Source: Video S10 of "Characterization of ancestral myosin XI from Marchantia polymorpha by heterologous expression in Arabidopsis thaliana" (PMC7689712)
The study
The authors study myosin XI, an actin-based motor protein involved in organelle transport in plants, from the liverwort Marchantia polymorpha. They measure the purified motor in vitro, express it in Arabidopsis cells and plants, and also look at organelle movement in Marchantia itself.

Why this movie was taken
It is part of the observations in Marchantia's own cells, made to measure organelle velocity in rhizoids. Three-day-old rhizoids were stained with 50 nM MitoTracker Orange CMTMRos, which labels mitochondria (shown in magenta), then washed and mounted in culture medium in a glass-bottomed dish. The methods describe growing the wild-type accession Takaragaike-1; no mutant or drug treatment is mentioned for this movie. There is a single fluorescence panel, taken on a confocal microscope, with one image every 10 s for 10 min (61 frames). No clock is printed. A white scale bar is drawn at lower right, but its length is not given in the available text.

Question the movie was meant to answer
Do mitochondria move in Marchantia rhizoids, and if so, how and how fast?

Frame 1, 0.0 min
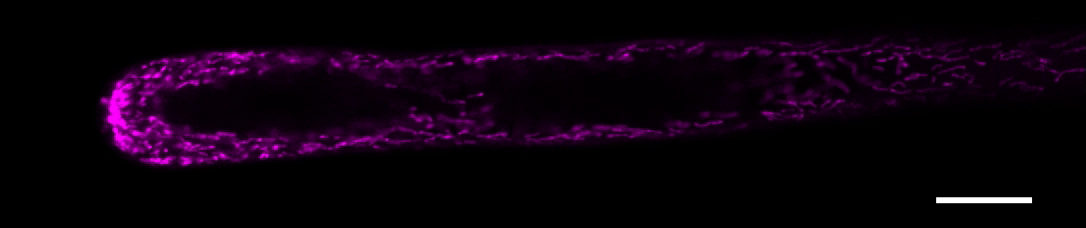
A Marchantia rhizoid is a single tubular cell that anchors the plant and takes up water, and it normally elongates by adding membrane and wall at its tip. In tip-growing plant cells generally, actin filaments guide secretory vesicles and organelles, and myosin XI walks along them carrying cargo or dragging the ER and surrounding cytoplasm. The experiment asks whether mitochondria here travel by that kind of transport, and how fast. MitoTracker accumulates in mitochondria that hold a membrane potential, so the strong labelling suggests they are energized and the cell is alive.

At the start, the mitochondria are strongly polarized. They crowd into the rounded apical dome, so densely that individual organelles blur together, perhaps supplying ATP where growth demands it. Behind the dome they line the cell periphery as short rods and threads, many parallel to the long axis, as expected if they lie along longitudinal actin cables, although actin is not labelled. They are absent from two long central regions, probably vacuole, which would confine them to a thin cortical layer. Mitochondria between these regions mark a bridge of cytoplasm, possibly around the nucleus. Farther back, longer mitochondria form a looser array. One frame cannot show whether any of them move or whether the tip is growing.

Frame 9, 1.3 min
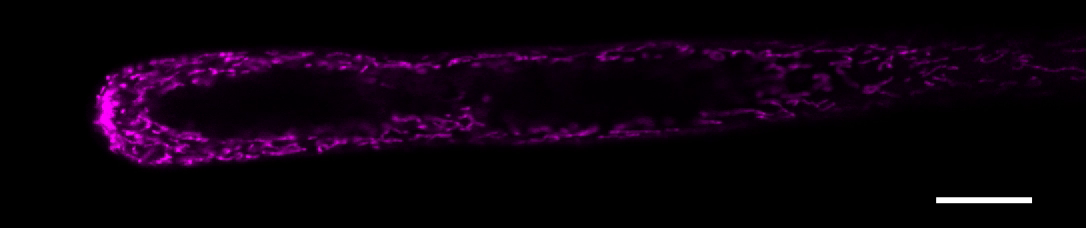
The rhizoid grows at its tip, and its cytoplasm moves up behind it. The dense mitochondrial crescent advances by about a tenth of the scale bar, and the front of the presumed vacuole follows. Mitochondria in the bridge shift tipward by a similar distance, although its rear margin looks fixed because new threads appear there. In the rear network, branched groups slide tipward by slightly more than the tip does, bending as they go. Fluorescence alone could not separate this from whole-cell sliding, but in the study's companion bright-field movie of this same rhizoid (Video S9) the wall behind the dome stays in place while the dome advances.

The crescent keeps its compact shape, so mitochondria are held near the extending tip, probably by continued delivery and retention on actin. Behind it and along the flanks, individual rods rearrange, mostly aligned with the long axis, and a few move rearward. There is no fast streaming. Instead, a slow tipward drift of the cytoplasm carries most mitochondria, with individual movement added to it. Myosin XI acting on actin or the ER could drive the drift, but so could drag by the advancing apical cytoplasm. In the crowded flanks, 10 s sampling leaves many single paths uncertain.

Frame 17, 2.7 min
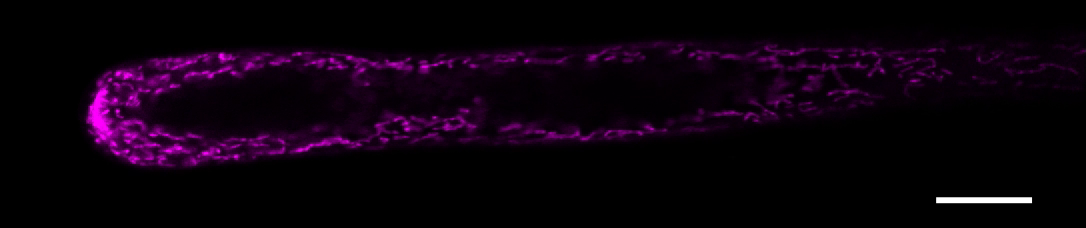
The rhizoid keeps growing at much the same pace, its mitochondrial cap advancing by somewhat less than a tenth of a scale-bar length. The front of the presumed vacuole follows, so the cytoplasm at the apex keeps a nearly constant depth.

The cap persists while its members shift. Short mitochondria at its margins and in the sparser cytoplasm behind it change position or shape between images, and few can be followed for long. This suggests a maintained accumulation rather than a rigid plug, probably balancing delivery, retention and loss, though no net inflow can be read. In bright field (Video S9, the same cell), the wall lies about an eighth of a bar ahead of the dense crescent, leaving a thin zone with few mitochondria. Moss caulonemata also have a narrow mitochondria-free zone at the extreme apex, thought to hold vesicles (PMC3476433).

Farther back, the bridge cluster stays recognizable as its threads bend, yet it travels tipward about as far as the tip does, and the rear network does the same or slightly more. The cytoplasm as a whole is therefore keeping up with growth by slow forward movement. This is far gentler than fast streaming, and it does not identify myosin XI as the motor.

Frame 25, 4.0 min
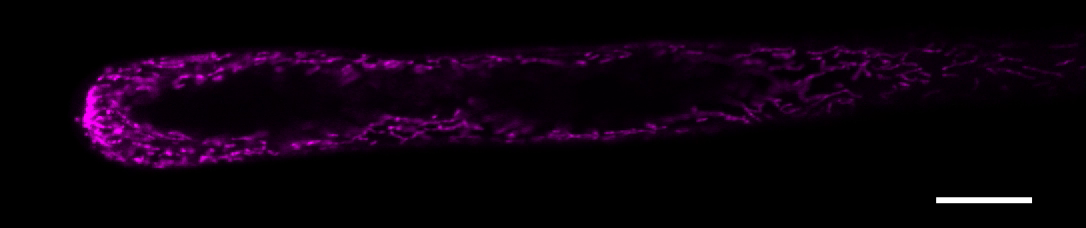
The rhizoid continues to elongate, carrying its mitochondrial cap forward by somewhat less than a tenth of the scale bar, with the presumed vacuole front again following. The cap itself is changing: its dense crescent becomes slightly thinner, while short mitochondria fill much of the sparse cytoplasm just behind it, many now lying along the growth axis. Retention at the apex therefore looks dynamic, perhaps through actin reorganization, although mitochondria shifting in and out of the focal plane could contribute.

One small mitochondrion behind the crescent can probably be followed throughout. It moves forward at roughly the cap's pace or slightly faster, with no long runs, suggesting that it is carried or tethered near the tip. By 3.8 min a small labelled body lies ahead of the crescent and remains there at 4.0 min. If it is a mitochondrion, the thin zone ahead of the cap is not completely closed to mitochondria.

The bridge cluster keeps moving tipward, by about as much as the tip grows, and the rear threads shift forward by at least that distance while bending and reorienting. Forward movement of cytoplasm thus extends far behind the apex, still slowly and without fast streaming.

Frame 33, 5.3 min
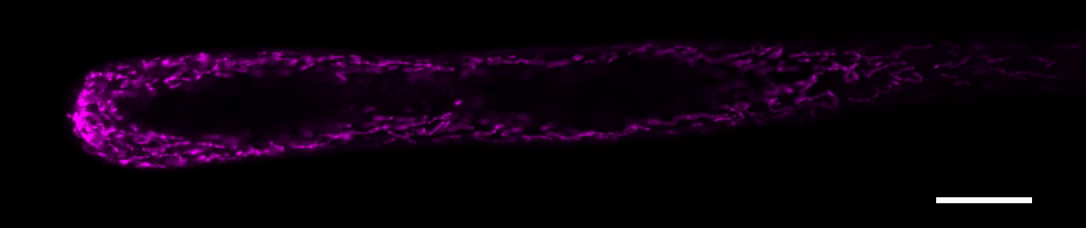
The rhizoid keeps elongating by roughly another tenth of a scale bar, and its apical mitochondria are redistributed as they travel with the tip. The crescent remains a compact plate until about 4.8 min. It then loosens: gaps open behind it, one side thins, and the dense population extends along the opposite shoulder of the dome. Retention at the apex is evidently adjustable, perhaps because the underlying actin is remodelled, though a change in focal plane could contribute.

The small labelled body ahead of the crescent advances too. The crescent narrows the gap until they nearly touch, yet the body still leads at 5.3 min. Stationary debris outside the cell would have been overtaken, and in bright field of the same cell (Video S9) the wall lies slightly ahead of the body, so it is probably a mitochondrion just inside the apex.

The bridge cluster rearranges and again moves tipward about as fast as the tip. In the rear network one thread curls into a hook or loop, while a neighbouring thread behind it travels tipward at about twice the growth rate. Most mitochondria therefore share a slow forward drift, and some outpace it, which simple carriage by a uniformly moving cytoplasm would not explain.

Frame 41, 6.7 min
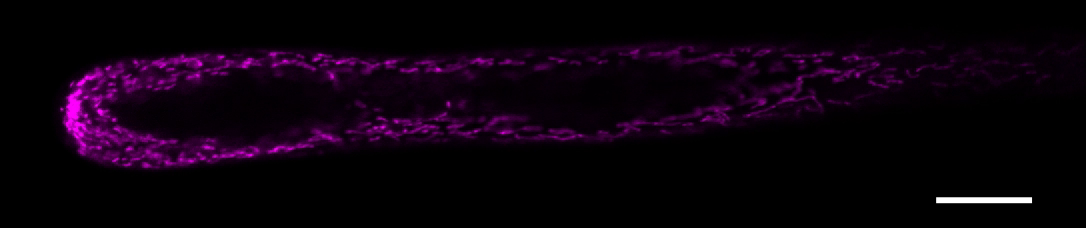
The rhizoid keeps elongating, by somewhat less than a tenth of the scale bar, while its apical mitochondria gather again. The lopsided, gapped crescent becomes continuous by 5.8 min, then thickens into a compact plate centred on the dome by 6.5 min, as the extra density on one shoulder disperses. The earlier loosening was therefore reversible, so retention probably fluctuates around a maintained state, perhaps through actin turnover at the apex. From about 6.2 min, a sparser zone separates this plate from mitochondria lining the presumed vacuole front, which advance much as the tip does.

The small labelled body ahead of the plate persists and keeps pace, lying slightly behind the wall seen in bright field (Video S9), as expected for a mitochondrion held at the apex.

The bridge cluster continues tipward at about the tip's pace, although mitochondria along the flank behind it lag. Neighbouring parts of the cortex therefore move at different speeds, which argues against whole-cell sliding. In the rear network, the hooked thread opens and straightens as it moves forward, and a rod behind it runs tipward at more than twice the growth rate. The forward movement is coordinated but not uniform, and it remains slow.

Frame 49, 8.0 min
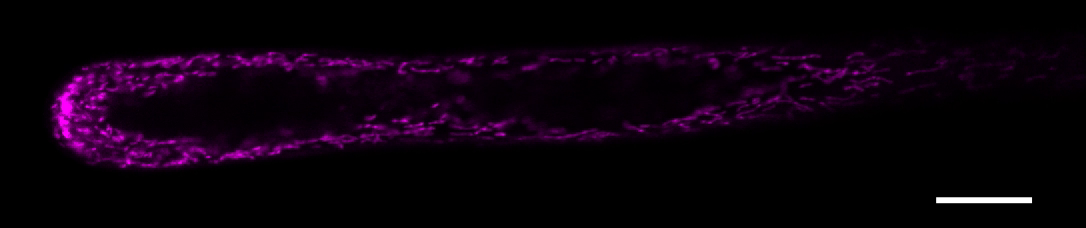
The rhizoid extends by roughly another tenth of a scale bar while its apical mitochondria spread out again. The plate stays compact through about 7.5 min, then breaks into a smaller core with patches along its flank. Short mitochondria, several parallel to the growth axis, fill the sparse zone behind it by 7.8 min. This second loosening fits fluctuating retention at the apex, perhaps through actin turnover, though a focal shift could contribute.

The small leading body stays distinct until about 7.3 min. By 7.8 to 8.0 min, several labelled bodies lie at or ahead of the plate's front, which favours mitochondria over a single particle on the wall. They come no closer to the wall seen in bright field (Video S9) than the foremost mitochondria did before, so a thin apical zone still excludes them.

A bright cluster at the presumed vacuole front keeps pace with the plate until about 7.5 min, consistent with being carried by advancing cytoplasm. Mitochondria in the bridge slow down and edge tipward only slightly, while granular cytoplasm on the other side of the bridge, visible in bright field, keeps the tip's pace. In the rear network, the forked group persists for most of the interval and slides tipward before its threads rearrange.

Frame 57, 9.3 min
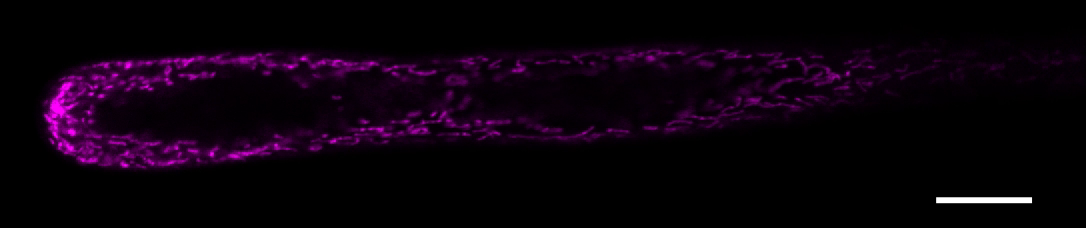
The rhizoid keeps extending, by somewhat less than a tenth of the scale bar, while its apical mitochondria regroup into an arc close under the dome. The patches left by the last loosening join up by 8.5 min. The densest cluster then settles toward one shoulder as the other arm thins, so apical retention recovers without becoming symmetric. The cluster advances slightly more than the front, narrowing the gap to the small mitochondria lying ahead of it. Those foremost mitochondria keep their distance behind the wall seen in bright field (Video S9), so the thin zone at the extreme apex persists.

One bright body behind the arc can probably be followed throughout. It rounds up and moves forward with the cap, without a long run, consistent with tethering or carriage by advancing cytoplasm.

The bridge mitochondria now stay almost in place, with rounded bodies strung across the cell, while granular cytoplasm beside them still moves with the tip in bright field. The bridge is therefore not one rigid unit. Rear threads tangle, then open into curved strands by 9.2 min, and the rear network keeps drifting tipward, though less evenly than before. One rod there outpaces the tip more than twofold, perhaps by transport on actin, but there is still no fast streaming.

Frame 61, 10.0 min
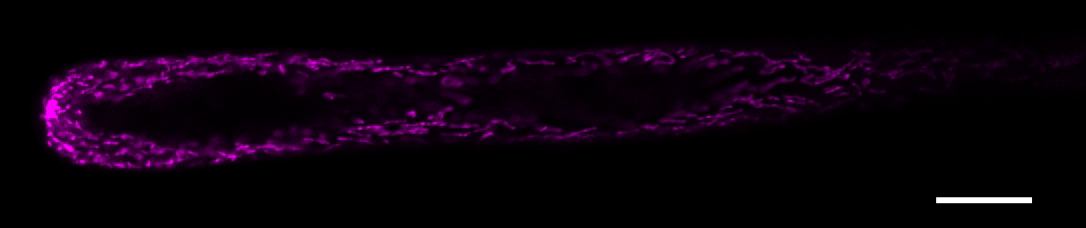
The rhizoid extends at its usual pace, about half the usual advance over half the usual interval, while its apical mitochondria concentrate into a compact patch. The cluster on the shoulder shifts toward the centre of the dome and advances slightly more than the front, almost reaching the foremost mitochondria by 9.8 min but still short of the wall seen in bright field (Video S9). Retention therefore again becomes focused near the tip, perhaps by a local actin patch.

Behind it, mitochondria do not move together. The rounded body I suggested was tethered or carried with the cap now stays nearly level, dims and drifts toward the flank, so any coupling was temporary. On that flank, a rod moves tipward slightly faster than the front while its neighbour advances little. That favours individual transport over uniform cytoplasmic carriage, without identifying the motor.

Bridge mitochondria hardly advance, and the drift of the rear network slows. Over the whole movie, most mitochondria move slowly toward the tip, typically at or below the growth rate of about 0.07 bar lengths per minute. A few reach two to three times that, and a minority move rearward. Absolute speed depends on the bar's unstated length.

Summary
The rhizoid is a tip-growing cell that maintains a dense apical pool of energized mitochondria while its cytoplasm moves up behind the tip. From 0 to 10 min the tip advances by about two-thirds of the scale bar, at a nearly constant 0.07 bar lengths per minute. In the companion bright-field movie of the same rhizoid (Video S9), the dome wall advances with the mitochondria while the wall behind it stays in place. This is growth, not whole-cell sliding.

The apical pool is maintained but not rigid. Its dense front stays about an eighth of a bar behind the wall throughout, but its shape changes. It is a compact crescent at first, thins near 4 min, loosens after 4.8 min, re-forms by 6.5 min, spreads by 8.0 min and gathers into a patch by 10.0 min. The densest area roughly halves. Delivery, retention and loss probably balance there, perhaps on actin.

Behind the tip, mitochondria line the thin cortical cytoplasm, many parallel to the growth axis. They bend and rearrange while drifting slowly tipward. The rear network moves as far as the tip or slightly farther over the movie. Bridge mitochondria keep pace until about 6.7 min, then nearly stop, and the flank behind them lags. There is no fast streaming.

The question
Largely answered. Mitochondria do move, and mostly toward the tip. Of about 520 followed for 2 min or longer, about 80% shifted clearly tipward and about 4% clearly rearward. The median tipward speed is about 0.05 bar lengths per minute, slightly below growth. A few rods reach about 0.18, nearly three times growth (0.0–1.8, 4.8–6.5 and 7.0–10.0 min). These differences favour some individual transport added to a shared drift of the cytoplasm.

Absolute speed needs the bar length. If this cell has the usual wild-type rhizoid diameter of about 21 µm (PMC8177534, measured in mature rhizoids), the median is roughly 0.015 µm/s and the fastest rods about 0.05 µm/s. That is far below the roughly 1 µm/s reported for root-hair organelles and closer to moss protonemata, where mitochondria move at tens of nm/s (PMC3476433). Fast, brief runs could be missed at 10 s sampling. Without actin or myosin perturbation, the movie cannot identify myosin XI as the motor.

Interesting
1. The apical mitochondria loosen and regroup (4.8–6.5 and 7.5–10.0 min) while their front keeps its distance from the wall. Retention may fluctuate with apical actin or calcium. I am moderately sure of the change, but not of any rhythm, and focal shifts could contribute. Z-stacks with an actin or calcium reporter, plus low-dose latrunculin, would test this.

2. A thin zone under the apical wall stays nearly free of mitochondria throughout, with only small bodies reaching into it (for example 3.8–7.3 min). Moss caulonemata have a similar mitochondria-free zone of 2–3 µm (PMC3476433). I am fairly sure of the gap, but not of what fills it. Co-imaging mitochondria with a secretory-vesicle and a plasma-membrane marker would test whether it is a vesicle zone.

3. Cytoplasm migrates tipward far behind the apex, and the mitochondrial signal at the far rear fades steadily from the start, by more than half. The tip signal does not fade, so simple bleaching is unlikely. Mitochondria leaving the rear fit the drift, perhaps as the vacuole fills it, though a change of focus there could contribute. Actin or myosin inhibition during growth, with tonoplast and nuclear markers, would show whether the drift is motor-driven.

